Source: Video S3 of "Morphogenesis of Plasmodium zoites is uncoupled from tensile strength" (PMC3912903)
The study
The authors work with the rodent malaria parasite Plasmodium berghei. They study G2, a protein of the cortical cytoskeleton of ookinetes and sporozoites (motile mosquito stages), by deleting its gene, and compare the mutants with parasites lacking alveolins, another family of cortical cytoskeleton proteins. They examine cell shape, resistance to osmotic shock, infectivity and gliding motility.

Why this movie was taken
It belongs to the ookinete motility assay. Cultured ookinetes were mixed with an equal volume of Matrigel, mounted under a sealed coverslip and filmed. This one is probably an IMC1h-KO ookinete, lacking the alveolin IMC1h, shown for comparison with G2-KO and with G2/GFP controls. Single greyscale transmitted-light panel, no fluorescent marker shown; one frame every 10 s for 10 min (61 frames). No clock or scale bar is visible. Whether the DMSO solvent control or a calcium chelator was present is not stated for this file.

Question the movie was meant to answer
Does the ookinete move through the Matrigel, and if so, how fast, along what path and in what manner?

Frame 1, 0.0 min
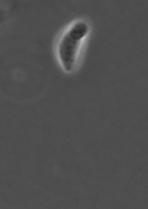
This is a single *Plasmodium berghei* ookinete, the motile stage that develops from the zygote and must cross the mosquito midgut wall, here embedded in Matrigel as a stand-in for tissue. From other work, ookinetes glide without cilia or shape-driven crawling. Myosin A, anchored in the inner membrane complex beneath the plasma membrane, drives actin filaments rearward, and the coupled surface adhesin CTRP grips the surroundings, so the cell moves forward apical end first. Under that complex lies a network of alveolins, including IMC1h, and beneath it microtubules run back from the apical end; together they give the cell its shape and stiffness. If this is indeed the IMC1h knockout, the film asks whether a weakened cortex still lets the motor produce useful travel, and at what speed and along what path.

At the start the parasite is intact and polarised, curved with one convex flank and one nearly straight side. It is broad through the middle and narrows to one tip, while the opposite end is blunt and holds the densest cytoplasm. The midbody breadth would suit a poorly braced cortex, but viewing angle could contribute. Phase contrast cannot identify the dense contents, and a single frame reveals neither which end leads nor whether the motor is engaged.

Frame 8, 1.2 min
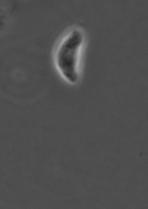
The ookinete is gliding, with its narrow tip leading, which makes that tip the probable apical end. Over 70 s both ends advance in the same direction by roughly a fifth of a body length while the neighbouring out-of-focus object stays put, so this is locomotion rather than drift or stretching. If the cell is about 10–12 µm long, a typical ookinete length, its speed is near 2 µm/min. Progress is steady, with no obvious stall, suggesting that the motor and adhesins are engaged and gripping the gel.

The path bends: the tip veers toward the concave flank and the long axis swings round, so the curved body appears to steer along its own arc. Meanwhile the rear becomes slimmer, its dense mass less compact, and a paler patch appears in the midbody. The parasite is probably rolling about its long axis, as in the corkscrew gliding known for ookinetes, though a focus change or cortical flexing could contribute.

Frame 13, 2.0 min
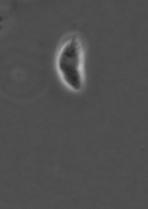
The ookinete keeps gliding, same end first, at about 2 µm/min (assuming the same body length): both ends advance by roughly a seventh of a body length in 50 s, without a stall or reversal. The path still bends toward the concave flank, swinging the long axis about another 12°, as much as in the longer interval before, so the motor is giving sustained, curved travel.

A shallow indentation forms in the concave flank behind the leading end and stays almost fixed in the gel as the front moves past it, while the paler midbody patch travels with the cell. The patch is therefore probably a real internal region, perhaps the nucleus. The indentation may mark gel contact or a tight spot deforming a compliant cortex, though rolling of a twisted body could produce it too.

The rear now tapers and fades while the front looks fuller, consistent with continued rolling or tilting out of focus. Narrowness no longer distinguishes the poles, so the apical assignment rests on direction of travel.

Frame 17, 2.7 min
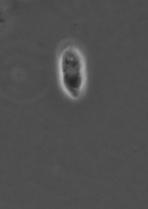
The ookinete is probably rolling about its long axis as it glides. Over 40 s both ends advance by roughly a sixth of a body length without a stall (2–3 µm/min on the assumed length), while the crescent outline turns step by step into a nearly symmetrical, slimmer oval. Length falls only slightly, so the bend has probably rotated toward or away from the viewer rather than straightened. The cell also stops turning toward its former concave flank and holds its heading, as expected if the bend now lies along the optical axis. The motor and adhesin track may therefore run obliquely around the cortex. Yet the path stays almost straight, without the wide sideways swing of wild-type helical gliding (helix radius about 2.2 µm, one turn in about 1.6 min; PMC4286792).

The side indentation fades by 2.7 min. A faint notch appears on the opposite flank at a similar level, stays nearly fixed in the gel, then weakens too. This hints at a brief constriction, as reported for moving IMC1h-KO ookinetes (PMC3402405), but rolling could mimic it.

Internally, dense material stays just behind the tip, which itself looks paler. Small dark granules resolve at the rear, possibly haemozoin pigment.

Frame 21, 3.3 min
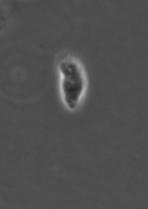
The ookinete speeds up while it keeps rolling. It creeps forward until about 3.0 min, then accelerates, and both ends cover about half of the interval's travel in the last 10 s. The total is about a fifth of a body length in 40 s, or 3–4 µm/min on the assumed length, with a brief peak near 7. The neighbouring object stays put, so this is not drift. Probably adhesion sites released or more motors engaged together; pushing past resistant gel is an alternative.

As it accelerates, the near-symmetrical oval becomes bent again, but the other way: the flank that was concave at the start now bulges, and the formerly convex flank is indented toward the rear. The bend has probably swung through the line of sight and out on the other side, which favours continued rolling over rocking back, though cortical flexing could also reverse it. In the last 10 s this indentation moves forward mostly with the cell, so here it looks more like body curvature than a constriction fixed in the gel.

The pale midbody patch narrows and dark granules sharpen around a bright spot near the rear, consistent with a newly presented face.

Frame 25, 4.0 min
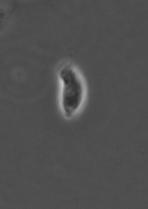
The ookinete settles from its brief burst into steadier gliding, and its tip turns again. The leading tip advances nearly a fifth of a body length in 40 s and the rear margin only about half as far, so the outline lengthens slightly; the cell as a whole averages 2–3 µm/min on the assumed length. Movement continues without a stall or reversal, so the fast step was transient and the motor and adhesins still deliver useful travel.

As the body becomes a clear crescent, with its concavity on the flank that was convex at the start, the tip veers toward that concave flank. The cell turned the other way in the first 2 min, when the bend faced the other side, and turning eased while the bend was hidden. This supports the idea that this curved cell steers along its own arc while rolling. Continued cortical flexing could also deepen the crescent.

The rear indentation travels forward with the cell, which favours body curvature over a gel-fixed constriction. The dense material behind the tip also keeps pace, while the bright spot among the rear granules fades, probably as rolling takes it out of focus.

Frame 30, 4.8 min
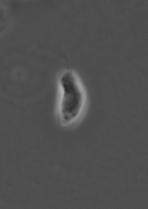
The ookinete keeps gliding the same way, at about 2 µm/min on the assumed length, but its two ends now move out of step. Until about 4.5 min the tip creeps forward while the rear, drawn to a small point, barely moves. The rear then advances and rounds off by 4.8 min, as the whole cell takes a larger step. Probably a lingering rear adhesion held against motor traction and then let go, although rolling or tilting could change the apparent rear edge. A faint strand behind the rear could be shed surface material, but it may equally be diffraction from the neighbouring object.

The tip continues to veer toward the concave flank and the crescent persists, so rolling is less evident than earlier and the path again follows the body's curve. The indentation travels with the cell, further supporting body curvature over a gel constriction. Dark granules resolve near the leading tip, perhaps through a modest roll or focus change.

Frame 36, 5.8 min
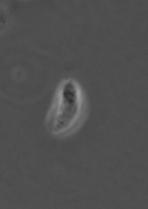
The ookinete keeps gliding with the same end first, and its two ends are back in step. Over 60 s the rear advances by about a fifth of a body length and the veering tip by about a quarter, still 2–3 µm/min on the assumed length. There is no stall, burst or lagging rear, so any rear adhesion that held it has probably let go and the motor is again giving smooth traction.

The tip veers further toward the concave flank, swinging the long axis about 14°, so the path still follows the body's bend. Meanwhile the indentation flattens and the front half loses contrast, gaining a broad double halo from about 5.2 min, while the dense rear stays distinct. The leading end is probably rolling and tilting out of the focal plane, taking the path into depth. True thinning of the front is less likely, and in-plane speed may now underestimate travel.

A small dark speck shows behind the rear. It moves forward with the cell only until about 5.2 min, then stays put in the gel as the rear pulls away, so it is more likely debris or shed material left in the wake than an attached strand or the cell's own diffraction.

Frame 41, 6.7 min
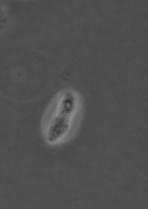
The ookinete glides on while rolling again, and its leading half comes back into focus. Both ends advance by roughly a fifth of a body length in 50 s, without a stall or burst, so speed is 2.5–3 µm/min on the assumed length, slightly faster than in the previous minutes. The granular cytoplasm behind the tip sharpens progressively from about 6.0 min, which argues against true thinning of the front and supports its earlier tilt out of focus.

As the front clears, the crescent straightens into a slim, slightly waisted oval, and the dense rear resolves into a ring around a bright spot. A similar spot appeared with the oval near 3 min. Since the concavity faced one side before that oval and the other side after it, this second oval probably comes half a roll later, giving about 4 min per half-turn; the spot may be an internal body visible whenever the bend lies along the line of sight, or a focus change could reveal it. The tip still veers toward its former concave flank, although the bend is less visible.

The faint specks behind the rear shift forward less than half as far as the cell, compatible with debris or shed material loose in the wake.

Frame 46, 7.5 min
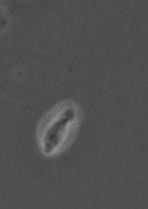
The ookinete takes another sudden forward step and then settles back to steady gliding. About a third of the tip's advance comes in the first 10 s, briefly near 5 µm/min on the assumed length, then it continues at about 2.5 µm/min while the neighbouring object stays put. This is a weaker step than the burst near 3.3 min, and as there, adhesions probably released together or more motors engaged.

The rear bright spot loses its ring and disappears by 7.5 min, much as it faded after 3.3 min. This supports continued rolling, though refocusing could contribute. The rear gains on the tip and the body looks slightly shorter, so some tilt or flexing is likely.

An indentation deepens just ahead of the dense rear, on the flank that was convex at 4–6 min, so the bend is probably emerging on the other side again. It moves forward more slowly than the cell, reopening the possibility of gel constriction. The long axis still turns away from this flank, so steering does not simply follow every visible concavity. The dark speck behind no longer follows, which argues against attached trailing material or the cell's own diffraction.

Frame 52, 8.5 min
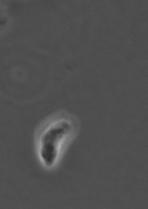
The ookinete glides steadily with the same end leading and bends back into a crescent, turning its path. Both ends advance by about a quarter of a body length in 60 s, or 2.5–3 µm/min on the assumed length, with no burst or stall, so the motor and adhesins still deliver useful traction.

From about 7.8 min the front half swings toward the concave flank while the rear half stays oblique, and the two ends draw slightly closer. The concavity now faces the same side as in the first 2 min and the opposite side from 4–6 min, so its return fits one complete slow roll in roughly 8 min, far slower than the 1.6 min turns of wild-type helical gliding (PMC4286792). Rocking back, or active or passive flexing of the cortex, could add to it. Steering again follows the bend, as it did before 7.5 min.

The concavity shifts from just ahead of the rear to the midbody, travelling at least as fast as the cell, which weakens the gel-constriction reading revived at 7.5 min. The front darkens and broadens as the rear pales and slims, probably because the cell is presenting another face and tilting, rather than moving cytoplasm forward.

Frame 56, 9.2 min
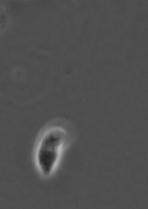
The ookinete glides on at an even pace while its bend begins to leave the plane of view again. Both ends advance by nearly a fifth of a body length in 40 s, about 3 µm/min on the assumed length, with no stall or burst, so the motor and adhesins keep gripping the gel.

The rear swings in behind the front and the crescent rounds toward an oval. The leading tip, now tapered to a point, holds a nearly straight heading instead of veering toward the concave flank. Steering also eased as the bend turned from view near 2.7 min, so this fits renewed rolling, although cortical flexing could straighten the body too. The rear keeps a broad, soft halo and looks shorter, probably because it is tilting out of focus.

From 9.0 min a pale patch separates the dense front from the rear cytoplasm. Its midbody position recalls the early patch, perhaps the nucleus coming back into view, but phase contrast cannot identify it.

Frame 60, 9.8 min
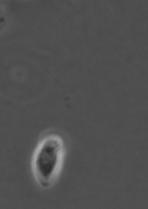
The ookinete glides on without a stall while its bend turns almost out of view. The cell advances by about a fifth of a body length in 40 s, about 3 µm/min on the assumed length, and the crescent becomes a nearly symmetrical oval. Similar ovals appeared near 2.7 and 6.7 min, with the concavity facing opposite ways before and after each. This third return therefore fits ovals at successive half-turns, roughly 7–8 min per full roll, though cortical flexing remains possible.

The rear's broad halo shrinks and fine granules sharpen there, as they did near 3 and 6.7 min, so the rear is probably returning to focus as the bend lines up with the line of sight. Meanwhile the dense front stops advancing, and a small dark spot separates ahead of it across a paler gap. This is probably the apical tip tilting into depth, rather than the cell pinching or shedding material.

Summed over the film, the parasite has travelled a little over two body lengths. If it is the IMC1h knockout, losing this alveolin does not abolish gliding, as published for this mutant (PMC3402405), but judging its speed requires the controls.

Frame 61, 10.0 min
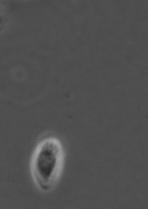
The ookinete is still gliding as the film ends, with no sign of stopping. In the last 10 s its rear and its leading tip each advance by about a twentieth of a body length, 3–4 µm/min on the assumed length, and the dense cytoplasm, whose front had seemed to stall, moves forward again with them.

The small dark spot at the tip keeps pace with the cell and now extends into a thin arc along one flank. That supports it being part of the apical end seen out of focus, rather than a fragment being shed. The halo widens and the body loses some contrast while the granular rear becomes more exposed, so the parasite is probably still rolling or tilting into depth, though 10 s is too short to separate this from a focus change.

Motor and adhesins therefore sustained traction for the full 10 min. The path curves gently but stays nearly straight overall, so the cell probably rolled slowly about its axis without tracing the helical path typical of wild-type ookinetes.

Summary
The ookinete, intact and polarised, glides through Matrigel for the full 10 min with one end always leading, so that end is probably apical. From other work, myosin A anchored in the inner membrane complex drives actin and coupled adhesins rearward, while alveolins and microtubules stiffen the cortex. This parasite is broad, only about twice as long as wide, like published IMC1h-KO ookinetes (length:width 2.1, against 4.7 in wild type; PMC4286792), but G2 knockouts are similarly misshapen (PMC6689960). It advances about 2.3 body lengths, with brief faster steps near 3.3 and 6.8 min and a rear that lags before 4.8 min.

Its outline alternates between crescents (0, 4.0–5.8, 8.5 min) and near-symmetrical ovals (2.7, 6.7, 10.0 min). The concavity faces one side of the path at 0 min, the other at 5.8 min, and the first again at 8.5 min. Successive ovals therefore probably mark half-turns, giving roughly 7–8 min per full roll. Rocking or cortical flexing remains possible. The cell turns toward whichever flank is concave and stops turning when the bend is hidden, and it survives without visible lysis.

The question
The movie answers mostly. The ookinete clearly moves: 0.0, 2.7, 5.8, 8.5 and 10.0 min show steady displacement past a stationary neighbour. Speed averages about 2.3–2.8 µm/min if the cell is 10–12 µm long; without a scale bar this is an estimate, and movement in depth is missed. That is close to the 3.0 µm/min published for IMC1h-KO ookinetes in Matrigel and below the 6.8 µm/min of wild type (PMC3402405). The path is forward, without reversal or circling, and nearly straight: net displacement is about 98% of the path, with one gentle curve after 5 min. The alternating bend suggests slow rolling, but there is no helical swing like that of wild type (radius 2.2 µm, 1.6 min per turn; PMC4286792), which again matches the straighter gliding reported for the knockout. A single focal plane cannot prove complete turns or their handedness. If this is IMC1h-KO, the alveolin is not essential for gliding. Genotype and treatment are unconfirmed. A companion film of a slim, curved ookinete, possibly the control, shows a similar in-plane displacement if the scales match, so these films alone do not show reduced speed.

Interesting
1. The fast steps (near 3.3 and 6.8 min, and more weakly at 9.7–10 min) fall in near-oval phases. Traction may depend on roll angle, for instance if adhesions release as the bend passes through one orientation. Outside these steps, speed is the same in ovals and crescents, so confidence is low. Test: track many cells in 3D and correlate speed with roll phase, alongside traction imaging with beads.

2. Small dark specks lie in the cell's wake. One hovers at almost the same place from about 5.2 to 9.2 min and others shift back and forth along the track. They could be shed material, since pieces have been reported to detach from the rear of IMC1h-KO ookinetes in Matrigel (PMC3402405), or debris loose in a channel left in the gel; similar specks also occur away from the path. Low confidence. Test: label the membrane or CTRP live, and image the track before and after passage.

3. Flank indentations sometimes lag behind the cell (2.0, 7.5 min) but mostly travel with it. Constrictions are reported in moving IMC1h-KO ookinetes (PMC3402405), so a compliant cortex might be squeezed by gel, though rolling of a bent body explains most cases. Low to moderate confidence. Test: membrane-labelled 3D imaging of wild type and mutants in gels of different density.

